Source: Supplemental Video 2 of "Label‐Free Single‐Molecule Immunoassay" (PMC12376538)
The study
The authors build a two-step sandwich immunoassay without labels. Capture antibodies on a gold-coated glass chip pull a biomarker out of buffer, serum, plasma or whole blood. After washing, detection antibody flows in while plasmonic scattering microscopy records single molecules at the surface. No cells are filmed.

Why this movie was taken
The two supporting videos illustrate specific versus nonspecific binding, which the software separates using the position, intensity, duration and frequency of events. The text available does not say which type this file shows, nor the analyte or sample. It is a small greyscale crop of the sensor surface; there is no dye. Contrast comes from scattered light. The frames look like processed differential images, in which the static background is subtracted and what remains reports changes, with binding of a particle expected as a brightening blob that then fades; this processing is inferred. The printed clock runs from 0 to 16.5998 s, about 33 ms per distinct frame. Scale bar 1 µm.

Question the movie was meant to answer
How does the signal at this spot on the surface behave over time, and what kind of binding does that suggest?

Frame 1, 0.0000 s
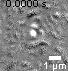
The system is an antibody sandwich assembled on gold. Capture antibodies fixed to the surface hold whatever biomarker they pulled from the sample, and detection antibodies, roughly 10 nm proteins, diffuse in from solution above. One that meets its epitope on a captured biomarker should lock on at two complementary surfaces and stay for seconds to hours. One that touches bare gold, blocking protein or a poorly fitting neighbour is held by weaker contacts, and often leaves quickly or returns repeatedly to the same sticky patch. The movie probes that difference through how long, how strongly and how often one site scatters the surface plasmon wave.

At clock zero one site already scatters strongly: a compact spot about half a micrometre across stands well above the speckle, with a weaker crescent about 0.6 µm away and a faint arc on another side. That width is set by optics, so it says nothing about the protein's size, and the flanking features are probably interference around a single scatterer, though a second one nearby is possible. If the images are differential, a particle has just arrived or is still settling, its start unrecorded. One frame cannot separate specific from nonspecific binding; persistence and recurrence will have to.

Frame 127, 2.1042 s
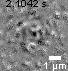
The molecule at this site does not settle: scattering there repeatedly rises and falls, as if something keeps approaching and leaving the gold, or rocks while held loosely. The strong gain at clock zero has reversed to a loss by 0.33 s, which is broader at 0.70 s; a second strong gain builds by 1.07 s and becomes mixed. A compact loss then returns, strong from 1.84 to 2.04 s while the surrounding gold is also disturbed, and shrinking by 2.10 s. All fall within a few tenths of a micrometre.

In this method a particle reaching the surface gives a gain and one leaving gives a loss [PMC9523780]. One molecule locking on should brighten once and fade, as one spot does in the paper's companion movie. Here each frame seems to compare neighbouring averages about 0.43 s long, so one brief contact would leave a gain and then a mirrored loss about that much later. Several such cycles favour repeated attachment to a sticky patch, the nonspecific case. A particle held by one flexible contact could look similar, since the sensing field reaches only about 100 nm from the gold [PMC9523780].

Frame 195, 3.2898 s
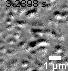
The particle at the central site still fails to settle. The last loss fades by about 2.2 s, and scattering rises again by 2.27 s, becomes two gains separated by a narrow loss from 2.40 to 2.50 s, is weak by 2.87 s, and reverses to a loss by 3.07 s. Gains and losses recurring within a few tenths of a micrometre fit repeated weak contact with the surface, or a loosely tethered particle changing height, better than one antibody locking into a sandwich. Overlap between the averaged frames prevents counting separate arrivals.

From about 2.77 to 3.04 s a compact gain stands about 1.1 µm away, possibly a second contact. It lies on a feature that also gives streaks at other times, so it may instead be fixed gold roughness. By 3.24 s, dark and bright pairs share one orientation across the field. Molecules would not bind in such unison; a small chip or focus shift probably left the static background uncancelled, so this moment says little about binding.

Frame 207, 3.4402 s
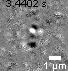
A particle at the central site scatters strongly again, and this gain is easier to trust because the rest of the surface has gone quiet. The field-wide pairs are almost gone by 3.34 s, as expected if a brief chip or focus shift ended. The central gain is faint at 3.31 s, strong by 3.34 s, dips at 3.41 s and recovers by 3.44 s. Another return to the same half-micrometre patch favours repeated weak contact or a loosely held particle over one stable sandwich. The adjoining dark lobe need not be a sideways step: the single binding event in the companion movie has a similar lobe on the same side, so it is probably part of one scatterer's image.

About 1.1 µm away, a compact loss outlasts the disturbance, so it is probably a local change. It follows the gain seen there by roughly 0.4 s, the spacing expected when a short contact passes through the subtraction, so a brief visit is plausible; altered gold background remains possible.

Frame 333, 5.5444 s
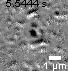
The particle at the central site still has not settled. Its gain continues to about 3.64 s, breaks up into mixed contrast, and becomes a compact loss by 3.91 s while the surface is quiet, so something at the patch probably left or lifted. The gain of 4.1 to 4.3 s and the loss of 4.78 to 4.84 s overlap field-wide disturbance and count for less, although the loss had already begun on a quieter surface by 4.51 to 4.64 s. A moderate gain returns at 5.04 to 5.21 s, again on a quiet surface, and by 5.54 s it has reversed to a strong loss. Static features show bright and dark pairs then, so the chip or focus has shifted slightly, but the central loss is mostly one-signed and closely mirrors the two-lobed gain at clock zero. That suggests a particle left or lifted off the gold, though the shift may exaggerate it.

Repeated returns to one patch still favour weak, nonspecific contact or a loose tether over a stable sandwich.

The neighbouring site 1.1 µm away gains near 4.3 s, loses by 4.7 s and gains again at 5.2 s. It may be a second sticky patch, but fixed roughness shifting with the gold could contribute.

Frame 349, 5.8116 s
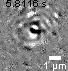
The particle at the central site seems to have changed its contact once more, and a larger change is starting. Its loss stays compact and strong through 5.61 and 5.68 s while the paired background features fade, so the loss at 5.54 s was not only a chip or focus shift. Because each frame probably compares averages of about 0.43 s, this persistence fits one departure or lift passing through the subtraction and is not itself a contact time.

By 5.74 s new gains flank a dark band, and by 5.81 s they have intensified, about 0.7 µm apart. A particle re-contacting the gold a few tenths of a micrometre away could give this, but faint arcs centred on the site appear at the same time. They suggest interference around one strong scatterer whose height, position or focus has begun to change, so the two gains need not be two molecules and are weak evidence for hopping. Background features also reappear in a new orientation, so renewed chip or focus shift may contribute. A settled sandwich still fits poorly.

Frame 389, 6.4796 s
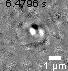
The particle at the central site is still moving or changing its contact with the gold, and the clearest evidence comes at the end, once the surroundings fall quiet. First, arcs centred on the site strengthen out to about 1.5 µm, peak near 6.05 s and have faded from most of the surface by about 6.35 s. Antibodies would not bind in rings, so this is probably interference around one strong scatterer, altered by a change in focus or in the particle's height. The arcs rise and fall smoothly with a width at half height of about 0.4 s, as one abrupt step would when passed through the averaging window.

The gains then reappear on a nearly perpendicular axis. By 6.48 s two compact gains, about 0.7 µm apart, lie beside a loss that has moved to one side. A loosely held particle re-contacting the gold could give this. The single binding event in the companion movie shows a similar gain, one-sided loss and weaker side gains, so the shape fits one scatterer's image and does not require a second molecule or a sideways step.

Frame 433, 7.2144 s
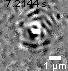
The particle at the central site probably changes contact briefly, then undergoes a larger change that undoes the earlier one. At 6.48 s two gains flanked a loss; these weaken by 6.61 s and have largely swapped sign by 6.75 s, with the second lobe reversing too. Linked lobes are easier to explain by one scatterer than by two molecules. A reversal this quick lies within the averaging window, so it could be one contact shorter than about 0.4 s and need not be rocking between positions. The site is almost silent at 6.85 s, then shows an off-centre gain beside a loss at 6.95 s.

Arcs begin by 7.08 s and are strong by 7.21 s, reaching nearly 2 µm around an intense mixed core. Core and rings have the opposite sign to those of the first ringed episode, which began about 1.3 s earlier. That gap is too long to be an echo of the averaging, so the first change in height, position or focus was probably being reversed. Either a scatterer moved and is moving back, or the optics shifted and recovered. The scatterer might be larger than one antibody, perhaps an aggregate, but uncalibrated contrast cannot show that. A stable sandwich still fits poorly.

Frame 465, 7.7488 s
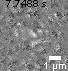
The particle at the central site, or the focus around it, probably made one abrupt change and then held nearly still. The ringed pattern keeps nearly the same shape while it strengthens to about 7.4 s, weakens through 7.55 s and is mostly gone by 7.68 s, with the same 0.4 s width at half height as the first episode. A wandering particle would reshape its lobes, whereas one step passing through a rolling subtraction would swell and fade like this. At its peak the pattern is an almost exact negative of the one at 6.0 s, so this step undoes the earlier one: the altered state lasted about 1.3 s. That fits a scatterer that changed its contact and returned, but also a temporary shift of focus or height affecting a scatterer that stayed bound.

A gain beside a loss, about 0.3 µm apart, outlasts the rings at 7.68 s and nearly vanishes by 7.75 s. That may be a smaller, later shift in position or tilt. Near-silence now means little is changing; the particle could be bound or gone.

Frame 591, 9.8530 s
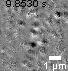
The particle at the central site did not stay still. Either it remained loosely held through the quiet moment or another arrived at the same patch. Scattering there rises strongly by 8.05 s, becomes a loss by 8.48 s, shows a compact loss beside a gain at 8.72 to 8.82 s, gains again at 9.15 s and falls from 9.28 to 9.52 s. The compact cores stay within about 0.3 µm of one another, so the patch itself keeps holding and releasing something, or a tether keeps returning its particle there. Reversals spaced by 0.3 to 0.45 s are what the averaging would make from brief contacts, so pairs of gain and loss may each be one short visit, and the true rate cannot be read. This continues to fit weak, reversible contact better than a locked sandwich.

A site about 1.1 µm away, probably the neighbour noted earlier, loses signal at 8.05 s, gains at 8.82 s and loses strongly at 9.65 to 9.85 s, when the centre is weak and mixed. Because the two sites sometimes match and sometimes oppose each other, a second sticky patch becomes more plausible than a fixed interference lobe. Other surface features also change at 9.85 s, though, so a small chip shift may contribute.

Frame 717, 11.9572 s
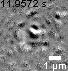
The particle at the central site appears to leave or change its contact for most of a second and then return. The site shows a strong compact loss from 9.92 to 10.39 s, with a smaller one 0.7 µm beside it by 10.22 s. From 10.6 to 10.96 s a gain sits at nearly the same core, with a smaller gain on the same side by 10.89 s, while most of the surroundings are fairly quiet. The loss and gain are separated by about 0.7 s, longer than the subtraction would put between the two signs of a brief contact, so two real opposite steps are likely. A gain-loss-gain triplet follows at 11.26 s, a gain and a side loss at 11.42 to 11.56 s, and the triplet returns at 11.96 s with its signs reversed, again about 0.7 s later.

Mirror patterns are what lifting then re-contacting would give. The shared shape fits one scatterer, perhaps loosely tethered, but each visitor to one patch would cast much the same image, so successive visitors could look alike. The 11.96 s reversal is less secure, because fixed surface features change too.

The neighbour 1.1 µm away gains amid faint arcs at 10.55 s and again near 11.5 s, but shows only a broad streak at 11.96 s, so its identity as a separate sticky patch stays uncertain.

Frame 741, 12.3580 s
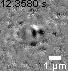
The particle at the central site probably makes another short contact and then lifts or leaves again. The central gain outlasts the disturbance of fixed surface features, which fades by about 12.09 s, so the 11.96 s pattern was not only a chip shift. Its lower loss weakens first, the gain shrinks, and the site is nearly quiet at 12.22 s. After a small gain at 12.29 s, a new pattern is strong by 12.36 s: the upper loss of 11.96 s is now a gain, and two losses lie roughly where the main gain was. This happens on a fairly quiet surface, so it is a local change. It comes 0.4 s after the earlier pattern, however, close to the spacing at which the subtraction turns one brief contact into its own mirror, so it need not be a second pose. The lower lobe did not reverse, so the match is partial and a different visitor or a real further step remains possible.

About 1.1 µm away, a compact loss emerges from the streak by 12.02 s and keeps its sign while the centre fades and reverses. That independence makes a second sticky patch releasing something more plausible again, though altered gold background could also contribute.

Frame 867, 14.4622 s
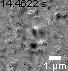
The particle at the central site keeps returning to and leaving the same patch, sometimes within a fraction of a second. The paired losses of 12.36 s deepen by 12.49 s and persist to about 12.73 s, roughly the averaging time, which fits one departure or lift. A smaller gain centred slightly to one side stands there from 12.93 to 13.09 s, the loss returns at 13.19 s, and at 13.43 s it has a weaker companion about 0.7 µm away, like the 10.22 s pattern. A compact gain then flashes at 13.59 to 13.63 s, turns to a loss by 13.69 s and to a gain again at 13.86 s. Flips this fast suggest very brief contacts, or changes in height, much shorter than the averaging. After near-silence at 13.93 s, gains cover both lobes at 14.09 s, and a strong compact loss follows from 14.23 to 14.36 s on a quiet surface. A fainter version of 12.36 s is present at 14.46 s.

Recurring shapes are expected from any single scatterer on one patch, so they do not separate a loosely held particle from successive visitors. A firmly bound scatterer disturbed by chip or focus motion is less likely where the surroundings are quiet.

The site about 1.1 µm away gains at 13.76 s and loses strongly at 14.46 s while the centre is weak, supporting a separate source, although gold roughness remains possible.

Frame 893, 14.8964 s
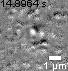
The particle at the central site probably makes one of its clearest contacts here, moving back toward the gold. The gain above two losses strengthens by 14.53 s. By 14.63 s a strong compact gain has replaced the main loss, and by 14.70 s the second loss has become a gain too, beneath a loss where the upper gain had been. This pattern holds through 14.76 s, when the surface is quiet, so chip motion alone is a poor explanation. It dips at 14.86 s and is partly back by 14.90 s. It closely repeats the gain pattern of 6.48 s, and resembles the single binding event in the companion movie, with its loss on one side and weak side gains, so one scatterer arriving at or approaching the patch is the simplest reading. A loosely held particle touching down again and a new arrival at the same sticky patch would look alike, and the duration may only be the averaging window.

The site 1.1 µm away stays a loss while the centre reverses, then fades by 14.76 s, which supports a separate source. Paired fixed features return by 14.90 s, suggesting a renewed slight shift of chip or focus.

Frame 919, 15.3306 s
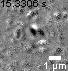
The particle at the central site gives a gain and then its mirror-image loss, which one contact ending soon after it began would produce. At 14.96 s two gains still sit below a strengthened loss, so the earlier contact has not yet faded from the average. By 15.10 s a new loss has opened on the far side of the main gain, perhaps a small sideways step or tilt. The site is nearly silent by 15.26 s, then within about 70 ms shows a gain above two losses, with all three lobes opposite to 14.96 s. So complete a reversal points to one scatterer instead of unrelated visitors. Its delay of 0.37 s is close to the spacing imposed by the subtraction, so it shows that the contact did not last, without showing that the particle returned to an earlier pose.

Several fixed surface features also reverse between 14.90 and 15.33 s, so chip or focus motion acting on a firmly held scatterer could contribute. About 1.2 µm away a faint loss was deepest near 15.20 s, before the centre changed, then weakened and slightly deepened again at 15.33 s; this is too weak to test whether a second sticky patch is independent.

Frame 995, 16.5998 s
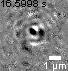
The particle at the central site never locks on before the recording ends; something is probably still touching and leaving the patch. The pattern at 15.56 s, two gains flanking a narrow loss, fades by 15.76 s and returns with all three signs reversed by 15.97 s. That 0.41 s delay is about the averaging time, so the pair may record one brief change. A strong compact gain follows from 16.10 s, with a weak companion by 16.17 s, and holds until about 16.47 s, probably a closer approach to the gold. It then collapses within about 0.1 s, and by 16.60 s both positions are strong losses beneath a gain, repeating the 15.33 s pattern more intensely. Arcs around it suggest a larger height change, or a focus shift, still in progress.

Over 16.6 s the core spends about as much time in strong gain as in strong loss, 23% each, so there is no sign that scattering was added for good. Such recurrence at one half-micrometre patch fits weak, reversible, probably nonspecific binding better than a stable sandwich. One loosely held scatterer, successive visitors, or a firmly bound particle disturbed by chip motion remain possible. The averaging hides true contact times, and nothing here identifies the molecule.

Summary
Capture antibodies on gold hold biomarker so that a detection antibody can complete a sandwich. A well-matched antibody should bind once and stay; one on a sticky patch is held weakly and leaves or returns. Plasmon scattering reports both as differences: arrival gives a gain and departure a loss [PMC9523780]. Here each frame seems to compare successive averages about 0.43 s long, so one brief contact appears as a gain followed by its mirror-image loss.

One half-micrometre site never settled in 16.6 s. It gained strongly at 0 s, and gains and losses then alternated, with strong losses at 1.84–2.04 s and 5.4–5.7 s. Rings around the site swelled and faded near 6.05 and 7.4 s. The second ringed pattern was the near-exact negative of the first, so a change in height, position or focus was undone after about 1.3 s. The site was almost silent at 7.75 s, yet strong signals resumed by 8.05 s. A strong loss at 9.92–10.39 s was answered by a gain at the same core at 10.6–10.96 s. Further gains and losses followed, including fast flips near 13.6 s, a gain at 14.63–14.96 s and its mirror at 15.33 s, until an intense loss at 16.60 s. Strong gain and strong loss each filled about 23% of the recording, so no lasting addition is evident.

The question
The movie answers this partly. The signal repeatedly rises, reverses and returns at one patch instead of brightening once and fading, which suggests weak, reversible and probably nonspecific binding. In the paper's companion movie, by contrast, one spot brightens strongly once near 4.75 s, fades within about half a second and shows no matching loss, as stable attachment should. The best evidence here comes when the surroundings are quiet: the gain at 3.34–3.64 s and loss at 3.91 s, the loss persisting at 5.61–5.68 s, and the change from loss to gain at 14.53–14.76 s. Field-wide shifts of the gold explain almost none of the central signal, although a focus change acting on a firmly bound, strong scatterer could still look similar, especially during the rings. Averaging hides true contact times, and neither file is labelled in the text available, so binding type cannot be confirmed.

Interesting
1. Mirror-image patterns recur, but many pairs are about 0.4 s apart (14.96 and 15.33 s; 15.56 and 15.97 s), as the subtraction would make from one brief contact. Pairs 0.7 s apart (10.22 and 10.89 s) or 1.3 s apart (6.05 and 7.4 s) are better candidates for real opposite steps. Repeated visits and a loosely tethered particle both fit. Confidence: high for recurrence, low for the tether. Test: analyse unsubtracted frames for dwell times, correct drift with fixed markers, and compare linkers of different lengths.

2. The site is intermittently ringed (about 6.05, 7.4 and 16.6 s). It may hold an aggregate larger than one antibody, or a gold defect or focus change may exaggerate the signal. Confidence: low. Test: calibrate with proteins of known mass, filter out aggregates, and image the bare spot beforehand by atomic force microscopy.

3. A site about 1.1 µm away changes largely independently of the centre, with no correlation above chance over the recording; for example, it holds a loss at 14.63–14.70 s while the centre reverses. It could be a second sticky patch or gold roughness. Confidence: moderate for independence, low for binding. Test: compare both sites before and after adding antibody, and with improved surface blocking.

